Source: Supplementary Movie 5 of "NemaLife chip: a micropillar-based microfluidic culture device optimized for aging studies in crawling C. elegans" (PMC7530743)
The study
The authors built a transparent PDMS chamber filled with micropillars in which C. elegans can be kept for their whole life in liquid with bacterial food (E. coli OP50), and test whether survival and health measures can be scored in it.

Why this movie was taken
It is an example recording for scoring pharyngeal pumping (the feeding contractions of the pharynx) at different ages; a companion movie shows a day 1 adult. Here a single day 10 adult, apparently wild type, is in the chip with food present. No fluorescent marker is described; this is a greyscale transmitted-light view from a stereo microscope. The regularly spaced circles are the pillars (nominally 60 µm wide with 100 µm gaps in the device used for the ageing work). Recorded at 20 frames per second; the methods say pumping movies were taken 15 min after adding food and scored by following the isthmus/terminal bulb of the pharynx. No clock or scale bar is visible in the frames seen.

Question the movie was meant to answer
What can be seen of pharyngeal activity in an adult of this age inside the pillar chamber, and at what rate does it cycle?

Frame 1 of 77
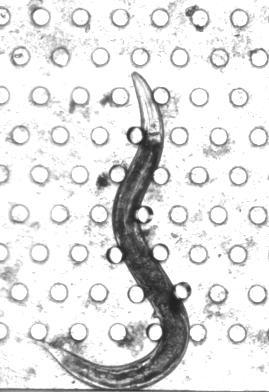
The system is the feeding pump of an old C. elegans: the pharynx, a tube of muscle that draws in bacteria and crushes them before they reach the intestine. In each pump, as known from other work, the corpus and anterior isthmus contract and open the lumen while the terminal bulb contracts and its cuticular grinder plates turn. Relaxation then expels liquid and traps the bacteria. The muscle is myogenic, but MC motor neurons set the fast pace, M3 neurons hasten relaxation, and food, through serotonin, speeds pumping. Young adults on food reach about 4–5 pumps per second, and the rate falls with age as muscle and its neural drive deteriorate. Seventy-seven frames at 20 per second give just under 4 s, enough to sample a pump of about 0.2 s only a few times per cycle.

Here the day 10 worm holds a crawling-like wave, its flanks pressed against several pillars. The clear head contrasts with the intestine, dark probably from gut granules and contents. Faint lengthwise lines mark the pharynx, and a small dark spot just ahead of the intestine is probably the grinder; the crossbar behind it may be the rear of the terminal bulb or the valve to the gut. One frame cannot show whether the muscle is contracted or relaxed.

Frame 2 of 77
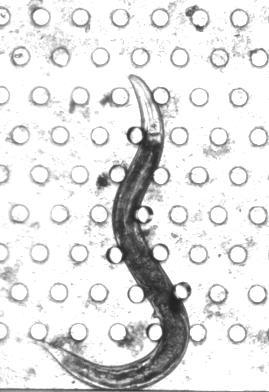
The worm bends its head sideways while the rest of the body stays put. Within one frame interval (about 50 ms), the nose swings away from the pillar beside the neck by roughly 20 µm, judged from the nominal pillar spacing, and the clear head becomes more curved. Behind the pharynx, the body keeps its wave and its pillar contacts, so this is a local head bend rather than forward crawling. Probably the head and neck body-wall muscles are shortening on the inner side of the curve and relaxing on the opposite side. These muscles and their motor neurons are separate from the pharyngeal pump, so the bend is not evidence of feeding.

The pharynx bends with the head, but the presumed grinder spot hardly moves. The spot and the crossbar behind it differ slightly in darkness and outline, too little to call a contraction. Because the bulb lies near the pivot of the bend, it is the better place to score pumping.

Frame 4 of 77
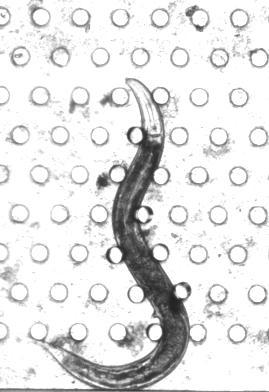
The terminal bulb probably begins a contraction: in the last 50 ms the presumed grinder moves tailward by about 7 µm while the crossbar behind it moves only about 4 µm, so the gap between them narrows by about 3 µm, from roughly 34.5 to 31.5 µm. A bend tugging on the pharynx should carry both structures together, as it does in the previous interval, so a shift of one against the other points to the bulb's own muscle. As known from other work, the bulb muscle contracts with the corpus and moves the grinder plates. Without a matching return it is still only the first half of a pump.

The head keeps bending in the same direction, so this is one sustained stroke rather than a twitch. The nose travels roughly 10 µm in each interval and ends hooked over toward the neighbouring pillar, while the convex side of the head stays against its own pillar. Inner-side head and neck muscles are probably still shortening. The gut front is pushed back a few micrometres, but the trunk behind it holds still and no wave passes backward, so this could be foraging or the start of a new body wave.

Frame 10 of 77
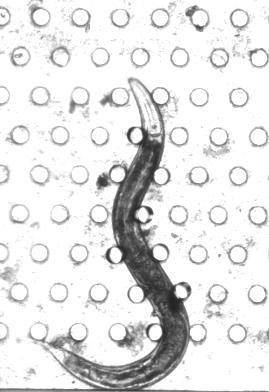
The pharynx completes its first visible pump. The presumed grinder reaches its closest approach to the crossbar, about 30 µm, and stays close for about 0.2 s, then moves back headward until the gap is again about 34.5 µm. The gap begins to reopen about 100 ms before the nose starts to move, while the head is still held in its bend, so release of the bend cannot be what starts it. A close phase of about 0.2 s matches the roughly 200 ms that pharyngeal muscle stays contracted in other work (PMC4791602), so the narrowing is probably terminal bulb contraction and the widening its relaxation.

The head holds its bend for roughly a quarter of a second, the nose creeping only a few micrometres, then swings back about 15 µm in the last 50 ms. Inner-side head muscles probably stayed active until their drive dropped or the opposing muscles took over, with cuticle recoil helping. As the head lets go, the trunk makes its first small move, sliding about 5 µm headward along its own curve.

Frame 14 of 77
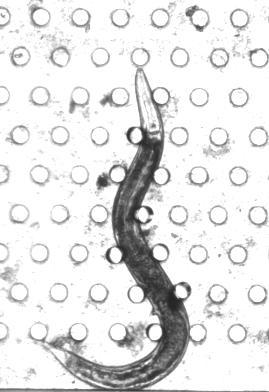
The pharynx starts a second probable pump while the worm slides forward. Grinder and crossbar both travel headward with the body, but the crossbar gains about 8 µm and the grinder only about 4 µm, so the gap closes again from roughly 34 to 30 µm. That is the grinder moving tailward relative to its bulb, hidden by forward sliding, and it repeats the size of the first contraction. It begins 0.4 s after the first, a provisional pace of about 2.5 pumps per second, below the 4–5 per second of a fast-feeding young adult.

The head unbends in one smooth stroke, the nose moving about 13–18 µm per 50 ms for three intervals and then much more slowly as it nears the pillar ahead. Muscles on the formerly stretched side are probably shortening, with recoil assisting. The trunk glides another 6–7 µm along its own curve, keeping its pillar contacts. The worm is therefore making a short, slow forward crawl as well as moving its head.

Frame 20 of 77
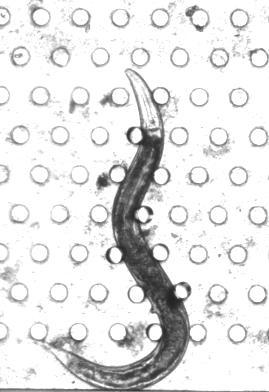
The terminal bulb relaxes abruptly and then probably starts a third contraction. Within 50 ms the presumed grinder jumps headward and its gap to the crossbar opens from about 30 to 34 µm; it stays open for about 0.2 s and narrows again at the end of the interval. Contractions have now begun at about 0.15, 0.55 and 0.95 s, so pumping runs regularly near 2.5 per second. Opening and closing both fall within or around one bend in a single direction, so head posture cannot account for them.

The worm meanwhile starts a second head bend toward the same side as the first. The nose pauses near the pillar ahead for about 50 ms, then sweeps roughly 45 µm over the next quarter second, probably through renewed shortening of the inner-side muscles. The bend begins about 0.7 s after the first, so head swings cycle more slowly than the pharynx. The trunk slides another 9 µm or so headward along its curve, so local searching is combined with slow crawling.

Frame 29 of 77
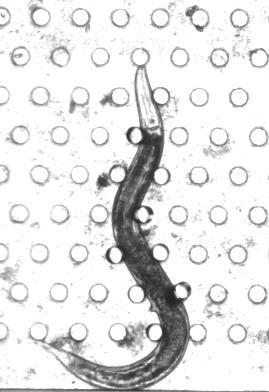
The pharynx keeps pumping: the presumed grinder stays close to the crossbar for about 0.2 s, springs headward so that the gap opens from about 31 to 35 µm in 50 ms, and closes again about 0.15 s later. This fourth closure begins at 1.35 s, again 0.4 s after the last, so the rate holds at about 2.5 per second. The grinder and crossbar also drift headward together with the body, and only their relative movement reports the bulb.

The worm completes its second head bend and straightens. The nose barely moves for about 0.15 s, then swings back at roughly 10–15 µm per 50 ms to the pillar ahead. This return starts about 0.7 s after the first, a provisional head rhythm near 1.4 cycles per second, probably from alternating drive to opposing head muscles with stretch feedback and recoil. Pumping at nearly twice that rate fits the pharynx having its own muscle and motor neurons. The trunk slides about another 9 µm along its track, so the worm is still advancing slowly.

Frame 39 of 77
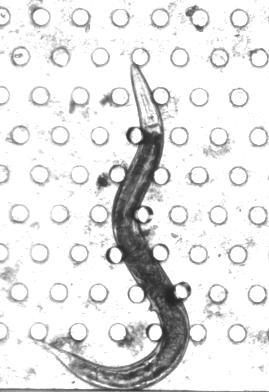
The worm makes a third head bend toward the same side, about 0.75–0.8 s after the second. The nose, which had reached the pillar ahead, slides roughly 50 µm across its face in 0.2 s, then stays almost still against the pillar edge for the last quarter second, less hooked than in the second bend. The inner-side muscles probably drive the sweep and the pillar then limits it. The forward slide of the trunk fades to a few micrometres, so the short crawl, some 30 µm in all, is ending.

With the head nearly still, the pharynx shows its clearest pump so far. The gap between presumed grinder and crossbar opens to about 35.5 µm, snaps shut to about 30 µm in 50 ms, and is open again 0.15 s later. Head posture hardly changes during this closing and opening, which argues strongly for terminal bulb contraction and relaxation rather than passive coupling. It is the fifth closure, at 1.7 s, only 0.35 s after the fourth, and it is briefer than the others. Pumping therefore varies a little from cycle to cycle around 2.5–3 per second.

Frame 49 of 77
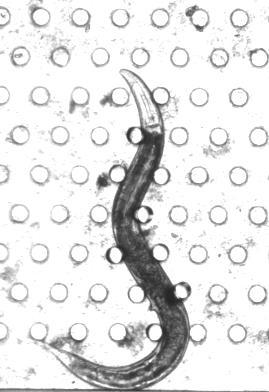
The pharynx completes a sixth pump and starts a seventh. The presumed grinder moves toward the crossbar over about 150 ms, closing the gap from 35 to 30 µm, moves away again within 100 ms to about 36 µm, and begins to close once more at the end of the interval. This closing is more gradual than the sudden one before it. Twenty samples per second place only a few points in each pump, so small differences in speed may be sampling. The pace stays near 2.6 per second through 2.4 s.

The worm deepens its third head bend instead of straightening, so the head rhythm is less regular than the earlier 0.75–0.8 s spacing implied, while the pharynx keeps its own time. The nose creeps under 10 µm while against the pillar ahead, moves roughly 20–25 µm over the next 100 ms as it clears that pillar, then slows almost to a stop. Inner-side muscles were probably under tension with the pillar holding the nose back; a second motor burst would look similar. The trunk now holds its place, so this is head searching without further crawling.

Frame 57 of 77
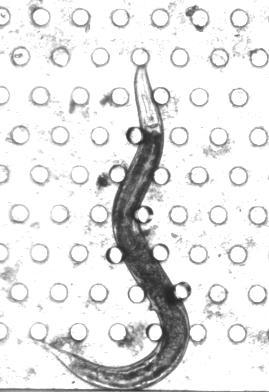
The worm releases its third head bend and straightens while its pharynx goes on pumping. The gap between presumed grinder and crossbar stays near 31 µm for about 0.2 s, opens to about 35 µm for 0.15 s, and begins to close for the eighth time at the end of the interval. It closes, opens and starts closing again during one continuous straightening of the head. Posture moves one way while the bulb reverses, so the bulb is acting on its own.

The return starts about 1.25 s after the second, compared with about 0.7 s between the first two, which strengthens the view that the head rhythm is irregular, probably because bends are held or reinforced for varying times. The nose swings back roughly 80–90 µm in 0.4 s: fast at first, slower as it nears the edge of the pillar ahead, then faster until it rests against it. Contact friction could explain the mid-stroke slowing, as could briefly weaker drive. The trunk keeps its place, so no further advance accompanies the stroke. Slow pumping at about 2.6 per second in an old worm contrasts with a head that still moves briskly.

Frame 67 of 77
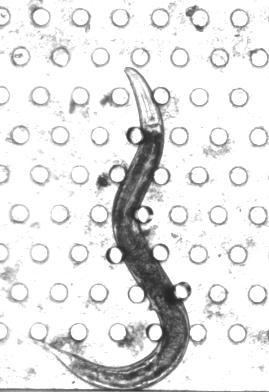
The pharynx finishes its eighth pump and begins a ninth. The gap between presumed grinder and crossbar stays near 31 µm for about 0.2 s, opens to 35.5 µm for about 0.15 s, then snaps shut to 30 µm in a single 50 ms step. Probable contractions have recurred every 0.3–0.45 s since the start, so the pharynx is rhythmic even though the head is not.

The worm first finishes its third return, the nose sliding about 20 µm further along the pillar ahead and slightly past straight, then starts a fourth bend toward the usual side. After about 100 ms of rest the nose sweeps back roughly 50 µm in 100 ms, pauses for about 50 ms at the pillar edge, moves another 20 µm or so as it clears that pillar, and slows almost to a stop. The bend starts about 1.5 s after the third, twice the earlier interval. Drive probably switched to the inner-side muscles, with recoil and release from the pillar adding speed. The trunk holds its place.

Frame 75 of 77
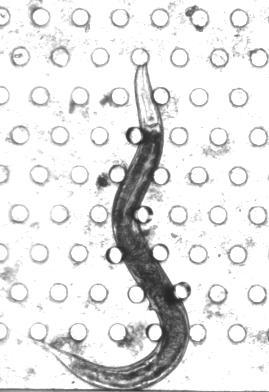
The pharynx completes its ninth pump and starts a tenth: the gap between presumed grinder and crossbar opens from 30 to nearly 36 µm, stays open about 0.2 s, and closes again to about 31 µm. From the first closure at 0.15 s to the tenth at 3.6 s there are nine cycles in 3.45 s, a rate of about 2.6 pumps per second, or roughly 155 per minute. A young adult on food, as known from other work, reaches 4–5 per second, so slower feeding at day 10 fits age-related decline, though one worm cannot show that age is the cause.

The worm ends its fourth bend quickly. The nose stays hooked for about 50 ms, swings back fast, then slows sharply once it meets the pillar ahead and creeps along it. Drive has probably passed to the opposing head and neck muscles, with recoil helping, and contact slows the nose. The return begins about 1 s after the third, against about 0.7 and 1.25 s earlier, so bends recur without a fixed period while pumping stays regular. The trunk holds its place.

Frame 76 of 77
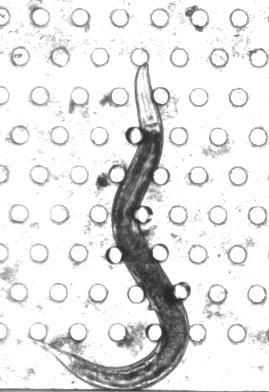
The terminal bulb probably begins to relax after its tenth contraction: the presumed grinder moves about 3 µm headward and the crossbar less, so the gap between them widens by about 1.5 µm within 50 ms. The direction and timing fit the earlier reopenings, which also followed about 0.2 s after each closure.

The worm is finishing its fourth return. Opposing head and neck muscles, or elastic recoil, still carry the nose about 5–10 µm along the edge of the pillar ahead, while the trunk keeps its place. The slow slide fits contact with that pillar. With the head moving so little, bending is a poor explanation for the widening.

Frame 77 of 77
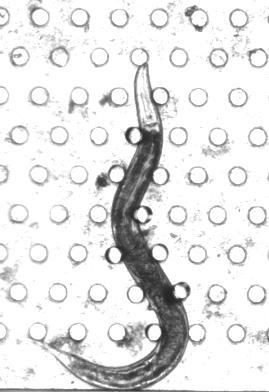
The terminal bulb goes on relaxing: the presumed grinder moves further headward from the crossbar, so the gap widens by another 2 µm to about 34 µm, close to its usual open value, and the spot looks paler, as it tends to in the open phase. The reopening that began 50 ms earlier is therefore nearly complete, and with it the tenth pump.

The head is held against the pillar ahead and the trunk keeps its place; the slight shift of the body is shared by the pillars, so it is not crawling. The pharynx thus cycles in a still head, as it did during the third bend. Over 3.85 s the bulb has gone through ten contractions at about 2.6 per second, each lasting roughly 0.2 s, alongside four irregular head bends. This day 10 worm is feeding steadily, at about half the top rate known for young adults.

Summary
The pharynx is a muscular feeding pump. As known from other work, its corpus and anterior isthmus draw in bacteria and its terminal bulb crushes them, at a pace set largely by MC neurons. Separate motor neurons drive the head and neck body-wall muscles.

In this day 10 worm both systems are active. The presumed grinder moves about 5 µm toward and away from the crossbar at the rear of the terminal bulb ten times in 3.85 s, closing near 0.15, 0.55, 0.95, 1.35, 1.7, 2.0, 2.45, 2.8, 3.2 and 3.6 s. Each close phase lasts about 0.2 s on average and is probably the contraction.

The head bends four times toward the same side, starting near 0, 0.7, 1.5 and 3.0 s, and straightens from about 0.45, 1.15, 2.4 and 3.4 s. The third bend is made in two stages and held longest.

Between about 0.4 and 1.5 s the worm also slides some 30 µm forward along its own curve, from head to most of the tail, then stops. The rest of the time the trunk stays in place.

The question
The pharynx can be located among the pillars and its cycle followed at the terminal bulb. Measured as the gap between grinder and crossbar, which cancels most head and body movement, the pump cycles at about 2.6 per second (roughly 155 per minute), nine full intervals of 0.3–0.45 s. The same rhythm is absent from the pillars, the gut and the trunk, and it continues when the head is nearly still (frames 34–39). The single day 1 worm in the companion movie, followed the same way for about 2 s, cycles at about 3 per second. The day 10 rate is therefore somewhat lower here, but one worm at each age cannot establish an effect of age. Taking the close phase as contraction rests on how pumps behave in other work; the rate does not depend on it. Corpus and isthmus lumen opening are not resolved.

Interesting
First, pumping is regular while head bending is not: pumps recur every 0.3–0.45 s, whereas bends start 0.7, 0.8 and 1.5 s apart. This fits separate control of pharynx and body wall. I am confident of the two rhythms, less so that they are wholly independent over so short a record. Longer recordings with both tracked would test for coupling.

Second, the day 10 contraction lasts about 0.2 s, near the roughly 200 ms reported in other work (PMC4791602), so any slowing may come from longer gaps between pumps rather than slower muscle. That would point toward weaker pacing, for example from MC neurons. Confidence is low at 50 ms sampling. Faster imaging or electrical recording at several ages, with and without serotonin, could separate muscle from neural decline; calcium oscillations in aged pharynx have been reported as preserved while pumping falls (PMC5356515).

Third, all four bends go to one side, the returns carrying the nose at most slightly past straight. This could be biased head motor drive, or pillars blocking the other side. I am confident of the pattern, not the cause. Compare worms at different pillar positions and on open agar.

